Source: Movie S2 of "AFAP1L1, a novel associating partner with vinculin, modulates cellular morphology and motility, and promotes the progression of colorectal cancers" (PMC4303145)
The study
The authors measure AFAP1L1, a member of a family of actin filament-associated proteins, in colorectal tumours, and raise or lower its level in cultured cancer cell lines to test what it does in these cells.

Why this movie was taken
It is one of four matching movies of human colorectal cancer RKO cells, a line chosen as AFAP1L1-negative: parental cells, this control, and two AFAP1L1-expressing populations. The cells here are RKO/LacZ, stably carrying a β-galactosidase gene in the same type of vector as a control; they do not receive AFAP1L1. They were seeded on a flat, fibronectin-coated dish and left for 9 h before filming. Single greyscale transmitted-light view with no fluorescent marker; the paper calls its matching stills phase contrast. One image every 4 min for 6 h (90 frames). No clock or scale bar is printed. For the paper's measurements, cells in such fields were tracked by the position of their nuclei, leaving out dividing cells.

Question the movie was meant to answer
What shapes do the control cells take on a flat surface, and how, if at all, do they move over 6 h?

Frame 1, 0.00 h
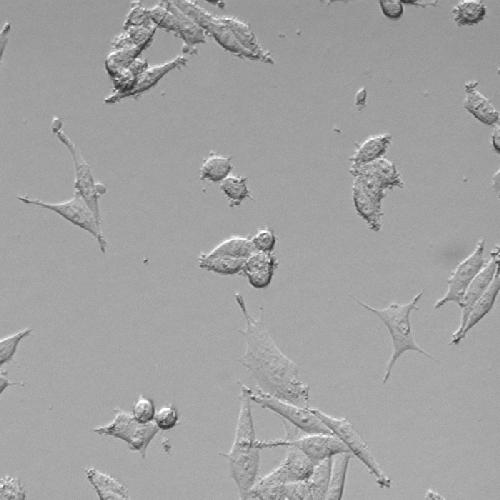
These RKO cells come from a poorly differentiated colorectal carcinoma, and here they carry only β-galactosidase, so they show how the line behaves without added AFAP1L1. On fibronectin, cells generally attach through integrins, which couple the matrix to actin; actin polymerisation pushes protrusions out, and myosin contraction tensions the body and retracts the rear. AFAP-family proteins bind actin filaments, so the experiment asks whether AFAP1L1 alters shape and migration; this population sets the baseline.

Nine hours after seeding, most cells have attached, but they have not settled on one shape. Many are spindles drawn out between tapered ends; one isolated cell is stellate, its concave edges running between four thin processes, as expected of a contractile body held at a few adhesion sites. The large cell in the close-up has spread so thin that it barely refracts light, while others stay compact with knobbly, probably blebbing or ruffling, margins. Neighbours touch and overlap in loose groups rather than forming a smooth-edged epithelial sheet, suggesting weak cohesion. The few round, highly refractile cells could be mitotic, poorly attached or dying; one frame cannot decide. Nor can it show movement: elongation suggests polarity, but not which end, if either, leads.

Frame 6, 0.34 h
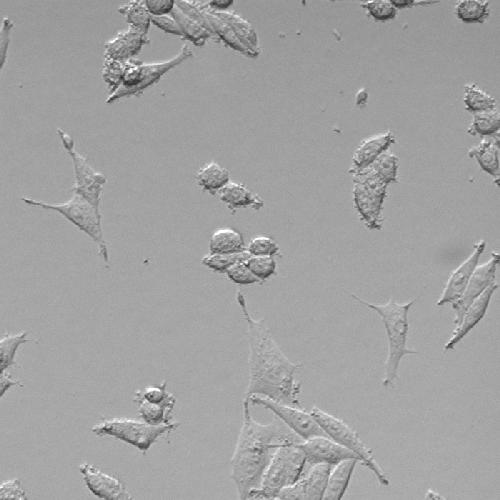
The control cells remodel their edges within minutes, but most bodies barely travel in 20 min. The isolated stellate cell shortens the thin process on one side while its lower end broadens, so the four-armed shape turns more spindle-like, although no arm is fully lost. Adhesions probably weaken at one side while actin-driven extension continues at the lower end, a first hint of polarity. In the small central pair, one cell similarly draws out a knobbly tip away from its partner.

Division may also shape this population. In the compact central cluster, a body that already shows a boundary at 0.00 h opens into two side-by-side cells by 0.13 h; late cytokinesis fits, but so do two overlapping cells sliding apart. A spread neighbour then rounds up by 0.34 h, probably entering mitosis. The two smooth round cells beside the polygonal cell become spiky and irregular after 0.07 h. They are plausibly recent daughters resuming attachment, which makes death less likely for them, though their division was not seen. At the foot of the field, a spindle cell widens into a thin sheet toward its neighbours.

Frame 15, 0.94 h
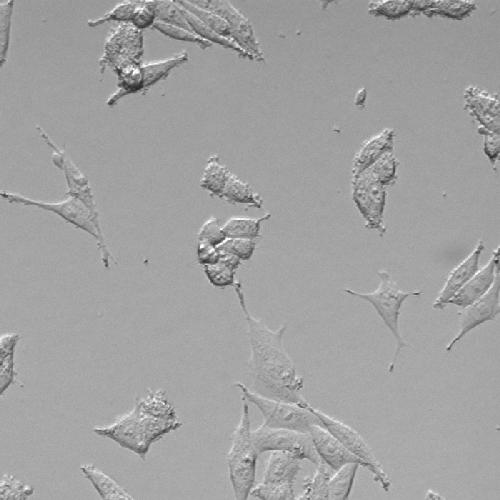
The control cells keep exchanging protrusions, and at least one now shifts its body. The isolated stellate cell pushes out a broad lobe opposite its long lower process, which thins and draws in as the cell body moves toward the lobe. This fits actin-driven advance with a contracting, releasing rear. Its earlier spindle shape was only a phase, since it is four-armed again. At the foot of the field, the thin sheet likewise proves temporary: that cell narrows back to a spindle, and gaps open between neighbours, in keeping with weak cohesion.

In the central cluster, the rounded cell splits between 0.67 and 0.74 h, confirming the suspected mitosis. Its daughters are already less spherical by 0.94 h, though one remains refractile. The two round cells beside the polygonal cell flatten against it by 0.67 h, as expected of reattaching cells rather than dying ones. The large spread cell's process meets the central cluster by about 0.81 h; whether they adhere is unclear.

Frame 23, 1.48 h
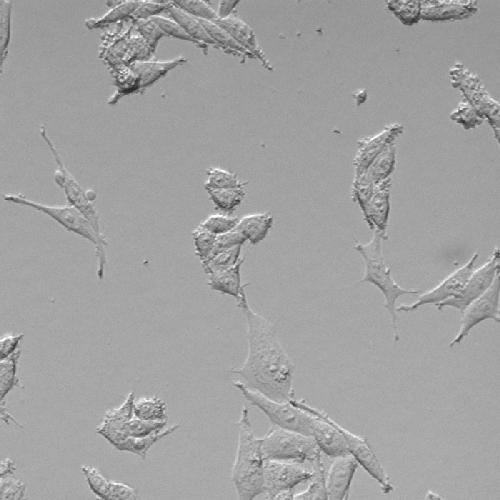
The stellate control cell now makes net headway. Its broad lobe extends to the lower tip of the neighbouring four-cell group, apparently touching by about 1.42 h, while its body follows and its long rear process shortens. This strengthens the earlier reading of actin-driven extension with rear retraction. A nearby spindle cell meanwhile sends a long process toward it, so contacts form by reaching between cells, whether by chance or guidance.

The small central pair does the reverse. Its drawn-out tip withdraws after about 1.15 h and both cells compact against each other beside the central cluster, probably through lost adhesion and cortical contraction. Two cells matching the recent daughters look round and refractile again at 1.15 h, then flatten by 1.42 h, so respreading is not steady. The large spread cell's process stays joined to the cluster, whose lowest cell now tapers toward it, favouring real adhesion under tension.

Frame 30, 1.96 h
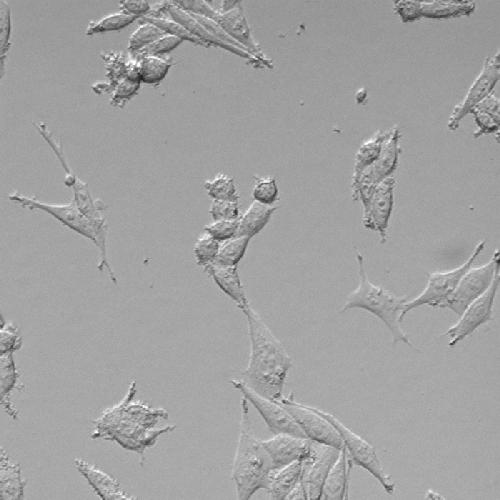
The control cells do move, but without holding a course. The stellate cell loses contact with the tip of the four-cell group between 1.62 and 1.75 h, and its leading lobe shrinks to a thin process. Its body then spreads toward the spindle neighbour, whose process it now meets. Its earlier headway was therefore not persistent migration; adhesion probably failed at the old front while traction shifted to another side.

The central cluster loosens into two arms as cells slide and elongate. The compact pair stretches into a short column and joins one arm after 1.82 h, while the lowest cell lengthens in line with the large cell's process, supporting tension across that contact. The cell at the other arm's tip becomes round and refractile by 1.96 h. In the upper group, a tapered cell likewise draws in after 1.75 h, leaving thin strands, probably retraction fibres. Either could be entering mitosis, but simple detachment remains possible without a visible division.

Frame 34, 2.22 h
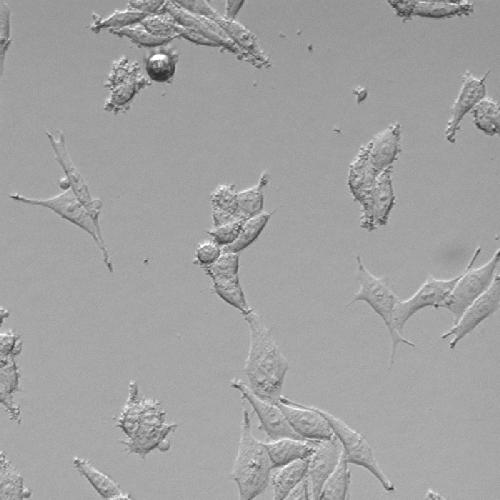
The control cells reshape quickly, and rounding now proves to have more than one outcome. In the central cluster, the round cell at the arm's tip sends out a pointed process by 2.09 h and flattens without dividing, so my mitosis suggestion was wrong there; temporary loss of adhesion and cortical contraction fits better. Its arm then swings back against the other, closing the gap, so the loosening was reversible rather than dispersal. A cell on the cluster's lower flank rounds up instead.

In the upper group, the drawn-in cell becomes a smooth, strongly refractile sphere by 2.16 h, separate from its blebby neighbours. This strengthens the case for mitosis, although no cleavage furrow is visible yet.

The stellate cell stays joined to its spindle neighbour and lengthens its lower process with little net body travel. The polygonal group draws in its broad corners, leaving a compact, spiky outline, probably as contraction outpaces adhesion.

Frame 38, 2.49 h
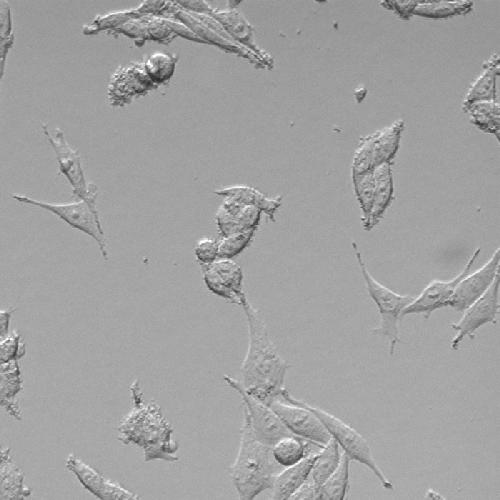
The control cells pull on one another as well as on the fibronectin. In the central cluster, the lower column shortens into a compact body by 2.49 h, yet the large spread cell's process stays attached and is drawn out thinner. This strengthens the case for a contact that carries actomyosin tension. Above it, cells pack into a tighter mass, while the top cell flattens over them as a cap with pointed ends. Near the right edge, one cell's long tail disappears between 2.43 and 2.49 h, probably a sudden adhesion release.

The sphere below the upper group still shows no cleavage furrow, so mitosis remains unproven; its blebby neighbours swing against it by 2.43 h. In the bottom group, another cell rounds into a smooth sphere between 2.36 and 2.49 h, a new mitotic candidate.

The stellate cell extends its lower process until about 2.36 h, then shortens it into a small lobe as its body edges toward its still-attached neighbour. The polygonal group pushes out a flat corner again, so its contraction was not lasting.

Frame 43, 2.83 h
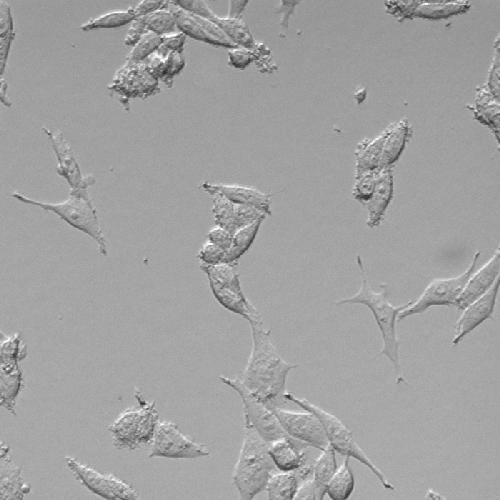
The control cells travel mainly by short, local advances. In the polygonal group, the flat corner that pushed out again proves to be the front of a whole cell: it spreads from 2.56 h, and its body follows, leaving a wedge-shaped cell still touching a compact, blebby partner. Actin-driven extension coupled to adhesion probably powers this, with loose cohesion letting the cells slide apart. The stellate cell lengthens its lower process and sends out a new side process after about 2.7 h, while its neighbour's contact holds.

Below the upper group, the smooth sphere loses its outline after 2.63 h, when a second rounded body lies beside it. Division is possible, but no furrow is clear, and the neighbour may simply have rounded. Cells of the upper group then reach down and join this mass. The bottom group's sphere stays round until 2.76 h, then elongates and pinches at the waist by 2.83 h, about 20 min after it became spherical, as expected of a cleavage furrow tightening at anaphase.

In the central cluster, the lowest cell elongates toward the large cell as that cell's process shortens, the contact shifting without breaking.

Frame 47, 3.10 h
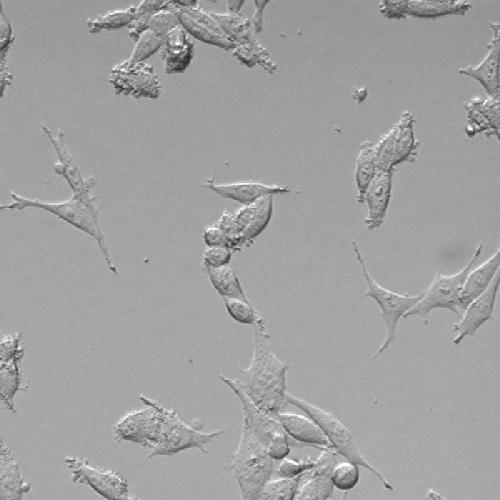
The control cells again switch between holding on and pulling apart. In the central cluster, the cap cell extends a thin process along the dish by 2.90 h, then peels from the cells beneath it by 3.03 h, leaving a slender spindle held to one flank cell. Traction at its ends probably overcame weak cell-cell adhesion, while the cells below contracted into a compact, blebby mass. The lowest cell also shortens to an oval, yet its link to the large cell's process survives.

In the bottom group, the pinched sphere is two separate rounded daughters by 2.90 h, completing its division; both turn irregular by 3.03 h as they begin to respread. A teardrop cell nearby rounds into a smooth sphere, a new mitotic candidate.

The stellate cell retracts its side process and, after 2.90 h, its lower one, extends the upper, and shifts its body toward its spindle neighbour as their contact broadens. The wedge cell's partner spreads against it by 2.97 h, so their partial separation was temporary.

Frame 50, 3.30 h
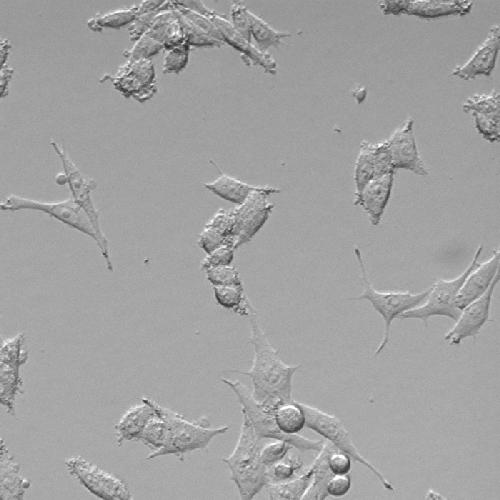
The control cells now give a clear cytokinesis. In the bottom group, the sphere that formed from the teardrop cell pinches into a dumbbell by 3.17 h and becomes two separate round daughters by 3.24 h, as expected of actomyosin-ring constriction. A lens-shaped neighbour then rounds between 3.10 and 3.24 h and stays spherical, making it the next mitotic candidate. Rounding alone still misleads: a slender cell in the upper group balls up by 3.17 h but is spreading again with a pointed process by 3.24 h, too brief for division.

In the central cluster, the lowest cells shorten and crowd upward, stretching the large cell's process to a fine strand that still holds, so the contact resists contraction. The former cap cell draws back one end, leaving a probable retraction fibre, and thickens. At the right edge, two touching cells part between 3.24 and 3.30 h, again showing weak cohesion. The stellate cell barely travels, stalled against its neighbour.

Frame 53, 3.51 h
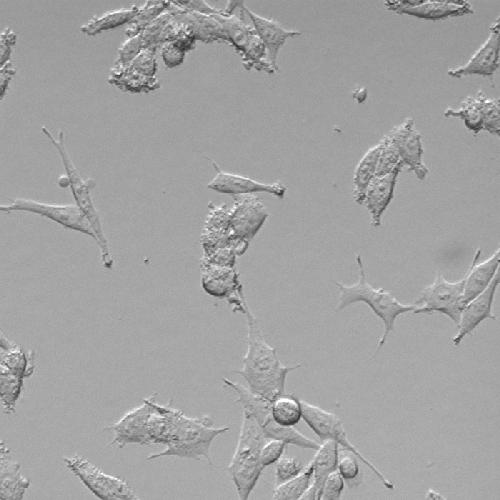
The control cells redirect their protrusions and finish the division seen earlier. In the bottom group, the two round daughters stay paired until 3.37 h, then separate and flatten. By 3.51 h one is elongated among its neighbours while the other is oval, as expected when mitotic cortical tension relaxes and integrin adhesions re-form. The neighbouring sphere remains smooth without a furrow, so it is still only a mitotic candidate.

The stellate cell's stall ends in a reversal. It broadens a lobe on its free side from about 3.44 h, its body shifts that way, and the contact with its spindle neighbour narrows to a thin bridge. Contact inhibition of locomotion could do this, but so could another random change of front.

In the central cluster, the lowest cells contract into one compact mass, and the former cap cell almost parts from it. The large cell's process still holds, and its nucleus and body shift toward the cluster, so that contact probably pulls on both partners. The polygonal group instead flattens and spreads.

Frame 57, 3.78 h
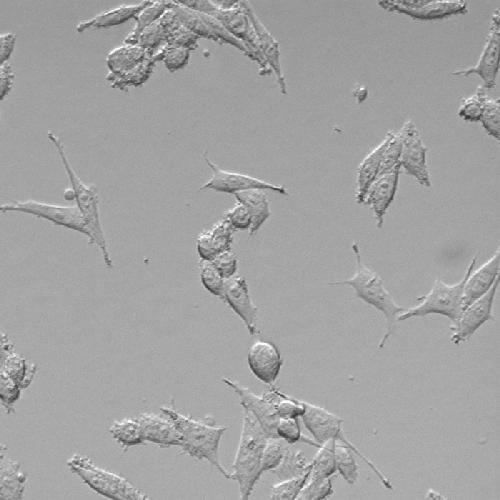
The control cells complete another division while a neighbour gives up its spread shape. In the bottom group, the smooth sphere, until now only a mitotic candidate, pinches into a dumbbell by 3.57 h and forms two daughters by 3.64 h. These bulge irregularly by 3.71 h, as expected when cortical tension relaxes unevenly and adhesion resumes.

The large spread cell narrows from 3.57 h and becomes a refractile oval by 3.78 h. Mitotic rounding is likely, with integrin adhesions dismantled and cortical actomyosin stiffening, but earlier rounding without division means a furrow is needed. Its contact with the cluster thins to at most a faint tether, while the lowest cluster cell lengthens toward it and the compact mass loosens into a chain. The former cap cell touches the cluster again.

The stellate cell's free lobe shrinks to a thin process, so its reversal was not sustained. The polygonal group contracts at one end while its opposite process reaches the bottom group.

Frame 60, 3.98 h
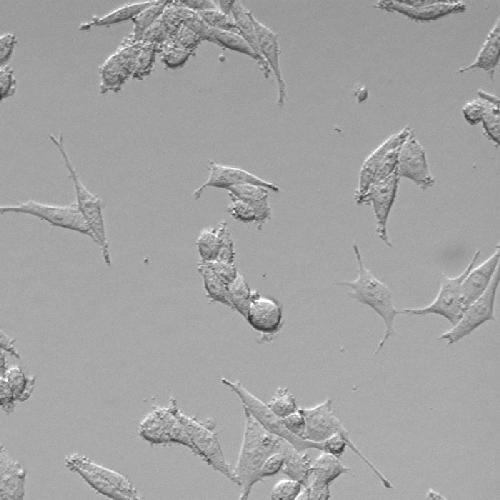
The rounded control cell springs back to the central cluster, probably hauled there rather than crawling. It completes its sphere by 3.91 h, still joined by a thin strand to the bottom group; within the next 4 min that link is lost and the cell jumps about one diameter onto the lowest cluster cell, leaving a ragged remnant on its far side. Release of one tensioned retraction fibre, with elastic and actomyosin recoil through the other, best explains such speed. The faint tether to the cluster therefore probably held, although the lowest cell's tip had drawn back. Mitosis remains likely, but no furrow is visible.

The cluster itself breaks after 3.84 h: the former cap cell and its flank cells part from the chain below, again fitting weak cohesion. In the bottom group, the recent daughters roughen unevenly as they resume attachment, while a cell where an older daughter had flattened balls up again by 3.98 h, so respreading can reverse. The polygonal group's free end draws in toward its process anchored at the bottom group. The stellate cell barely moves, its thin bridge intact.

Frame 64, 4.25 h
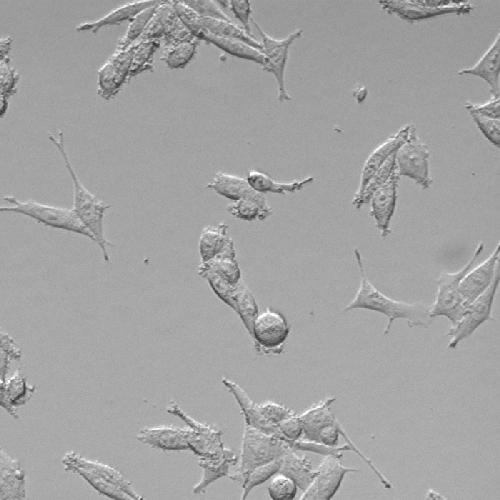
The control cells again move by anchoring one end and letting go at the other. The former cap cell stays spread over its flank neighbours until 4.18 h; within the next 4 min its rear end releases, and its body snaps toward the opposite process, becoming a small refractile bead behind a long, knobbly arm. Adhesion failure under actomyosin tension best explains that speed.

In the chain below, the lowest cell stretches past the sphere, which shifts about half a diameter with it. The sphere now shows a faint diagonal band, possibly a metaphase plate, which modestly supports mitosis; no furrow has formed. In the bottom group, the recent daughters flatten among their neighbours, while another cell becomes a smooth sphere, a new mitotic candidate.

The stellate cell broadens its thin bridge into a flat sheet toward its spindle neighbour as the neighbour's process withdraws, weakening contact inhibition as the reason for its earlier reversal. The polygonal group loosens into narrow cells with separate processes.

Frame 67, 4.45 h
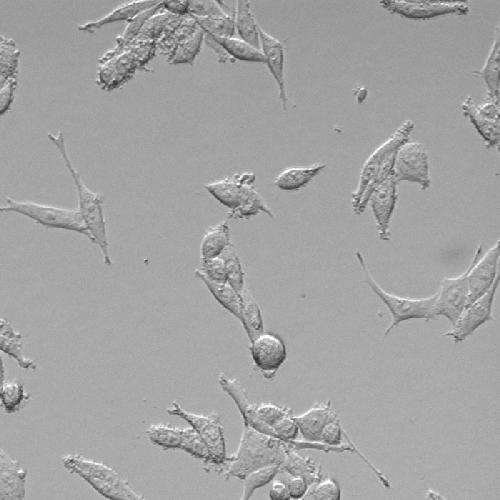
The control cells now turn local anchoring into real displacement. The former cap cell parts from its flank neighbours by 4.38 h, its body moving up its knobbly arm as the arm shortens, then flattens into a lone teardrop. Continued contraction toward a held front probably drives this. The stellate cell loses its free side process by 4.31 h, and its body shifts most of a cell length into the broadened sheet, meeting its spindle neighbour directly by 4.38 h while its upper process trails, still anchored. Contact attracts or at least tolerates advance here, again counting against simple contact inhibition.

In the bottom group, the sphere becomes two round bodies by 4.31 h, confirming mitosis; they stay paired and bulge, while a wedge-shaped neighbour rounds up.

The sphere at the chain's end shows a sharp band across its middle at 4.38 h, strengthening the metaphase-plate reading. The band is lost by 4.45 h, through anaphase onset or plate rotation, with no furrow yet. The sphere shifts outward as the chain's lowest cell lengthens.

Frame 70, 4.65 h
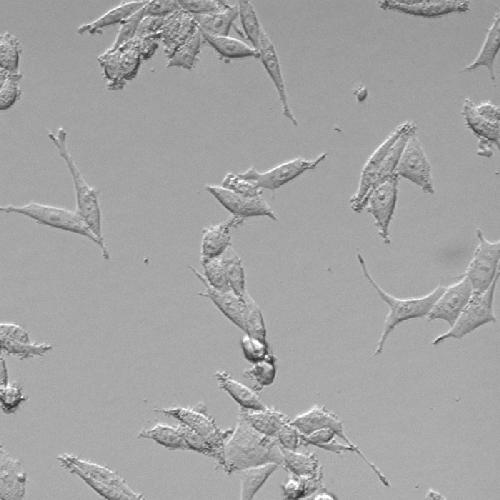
The sphere at the chain's end completes division, settling its fate: by 4.52 h it has become two round daughters on either side of the chain's lowest cell. The lost band was therefore most likely anaphase onset, although the furrow itself fell between frames. Both daughters bleb strongly by 4.58 h and draw in along the chain without spreading, as expected when cortical tension is still high and uneven and adhesion has barely resumed. Their parent, the once-spread large cell, took about 36 min from full roundness to division.

The former cap cell's escape is brief. It sends a process back toward its flank neighbours by 4.52 h, touches them by 4.58 h and stretches into a spindle, so its far end stayed anchored while a new front formed opposite.

In the bottom group, a long cell withdraws its rear between 4.52 and 4.58 h and shortens toward its held tip, again probably contraction after adhesion release. The stellate cell lengthens its lower process while its junction with its neighbour narrows, without much travel.

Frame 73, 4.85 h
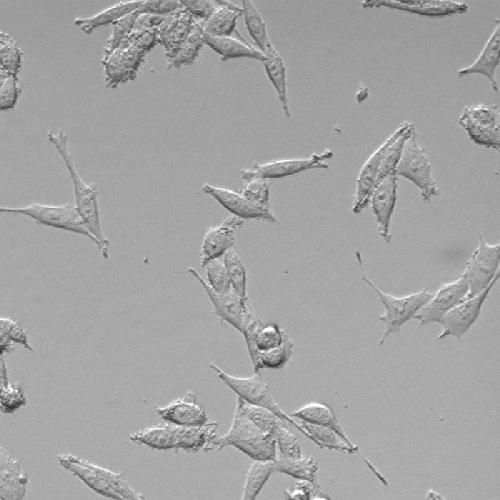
The new daughters begin to reattach, unevenly. By 4.72 h the lower one pushes a thin sheet onto bare dish, about 12 min after the division was first seen, and by 4.85 h a flat skirt borders the pair's outer side while the upper daughter remains round and refractile. Actin-driven lamella formation and new integrin adhesions probably replace the blebbing as cortical tension falls. The daughters also roll side by side against the chain, whose lowest cell reaches past them to the bottom group's uppermost cell, apparently touching it.

That bottom-group cell, which had shortened, flattens into a wedge with a long tail between neighbours, so its contraction was temporary. Two neighbours pull off the large flat cell by 4.79 h, then regain contact through thin processes, again loose and reversible.

The former cap cell narrows, forks its far tip and draws back from its flank neighbours, keeping only a small contact; its return was not sustained. The stellate cell retracts its lower process, leaving a faint probable retraction fibre, with little net travel.

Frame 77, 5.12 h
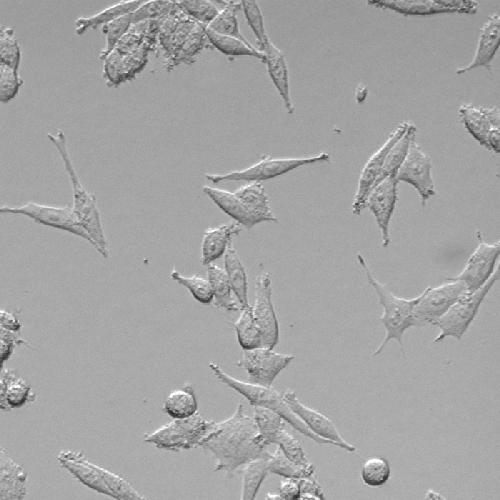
The daughters from the chain finish respreading and take on different shapes. Both flatten by 4.92 h; by 5.12 h, about 36 min after division was first seen, the upper is a spindle extending away from its sister, and the lower a thin wedge reaching the bottom group. Renewed integrin adhesion and actin-driven protrusion probably polarise them. The chain's lowest cell gives up its reach to that group between 5.06 and 5.12 h and shortens beside the spindle. The cell above parts from it by 5.06 h and contracts into a teardrop toward its anchored process.

In the bottom group, a lens-shaped cell rounds from 4.92 h, then between 4.99 and 5.06 h jumps nearly 1.5 diameters along a long tail, ending as a lone sphere near the tail's tip. This resembles the earlier jump, so recoil along a still-attached fibre probably moves this rounding cell too, rather than crawling. A polygonal-group cell also becomes a sphere; both are mitotic candidates without furrows.

The former cap cell extends back over its flank neighbours. The stellate cell barely travels.

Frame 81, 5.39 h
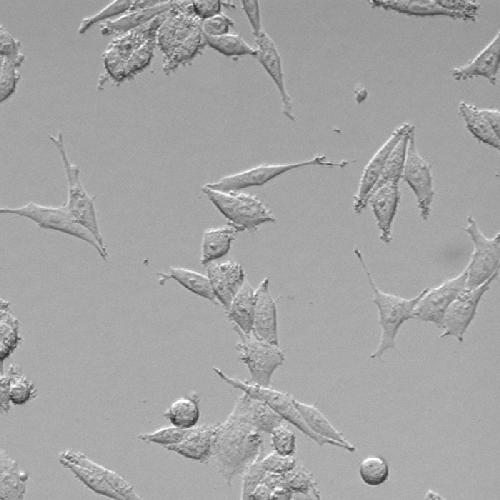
The control cells mend some contacts while loosening others. The chain's lowest cell, left compact beside the spindle daughter, flattens by 5.26 h and shifts up against the cells above, while the teardrop cell spreads into a lens from 5.19 h. Renewed actin-driven protrusion and adhesion probably drive both, so the earlier parting was reversible. Above them, a narrow cell draws in its lower end, most abruptly between 5.33 and 5.39 h, and becomes compact and knobbly, probably through contraction after adhesion release.

The lower daughter keeps a tapered foot beside the bottom group but swaps its sharp corner for a ruffling or blebbing margin, so polarity after division is not fixed. The large flat cell pushes a tapered sheet up to the long cell by 5.19 h; nearby, a cell balls up by 5.39 h.

The former cap cell touches its flank neighbours again while its far tip sprouts a thin branched process, with little net travel. Both smooth spheres still lack furrows, so they remain mitotic candidates. The stellate cell stays put.

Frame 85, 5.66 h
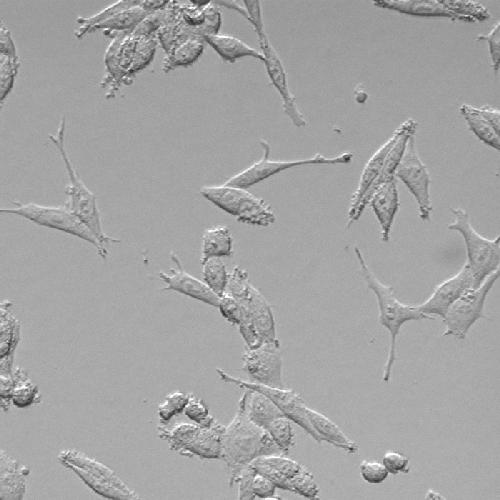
The control cells resolve both mitotic candidates. The polygonal-group sphere becomes slightly oval by 5.46 h and is two round daughters by 5.53 h; the lone sphere that had jumped along its tail becomes two by 5.60 h. That jumper was therefore a cell preparing to divide, which fits a passive ride on a retraction fibre better than crawling. The first pair turns lumpy and blebby by 5.60 h, as expected when cortical tension relaxes unevenly before adhesion resumes. By contrast, the cell that balled up near the large flat cell flattens to a teardrop by 5.53 h without dividing.

The polygonal cell beneath the first pair loses its tapered end by 5.46 h. The chain's top cell parts from the cap cell's flank neighbour by then too. Lower in the chain, a compact, blebbing body emerges between neighbours, its origin hidden by overlap, while the adjacent cell shortens to an oval and another spreads alongside. The former cap cell grows a side process by 5.66 h. The stellate cell lengthens its lower process as its junction narrows, still barely travelling.

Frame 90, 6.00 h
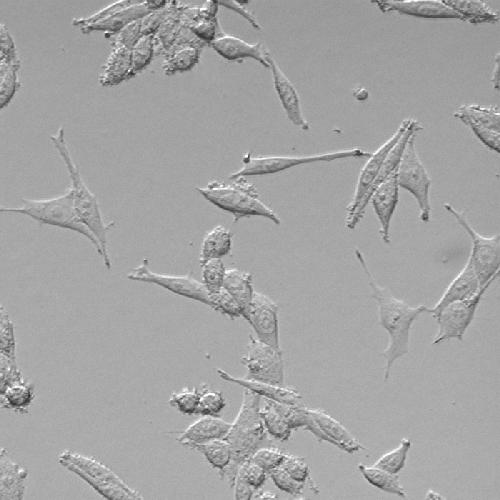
The two new sibling pairs reattach at very different rates. The lone pair on bare dish flattens by 5.80 h, about 12 min after division was first seen, then becomes a wedge and a spindle. The polygonal-group pair remains round and blebby at 6.00 h, about 28 min after division, so cortical tension has probably stayed high there; neighbour crowding could contribute.

The chain's overlap resolves when a blebby cell withdraws by 5.80 h, exposing a flat cell beneath. The chain's side spindle extends outward. The large flat cell drops the long cell by 5.80 h, then reaches it again by 5.87 h.

In the upper group, one spindle loses its long rear process between 5.93 and 6.00 h, probably by adhesion release. The former cap cell reaches the four-cell group; the stellate cell broadens downward, its junction a thin bridge.

Over 6 h, without AFAP1L1, these cells remain mixed spindles, polygons and blebby forms, moving by short, reversible advances.

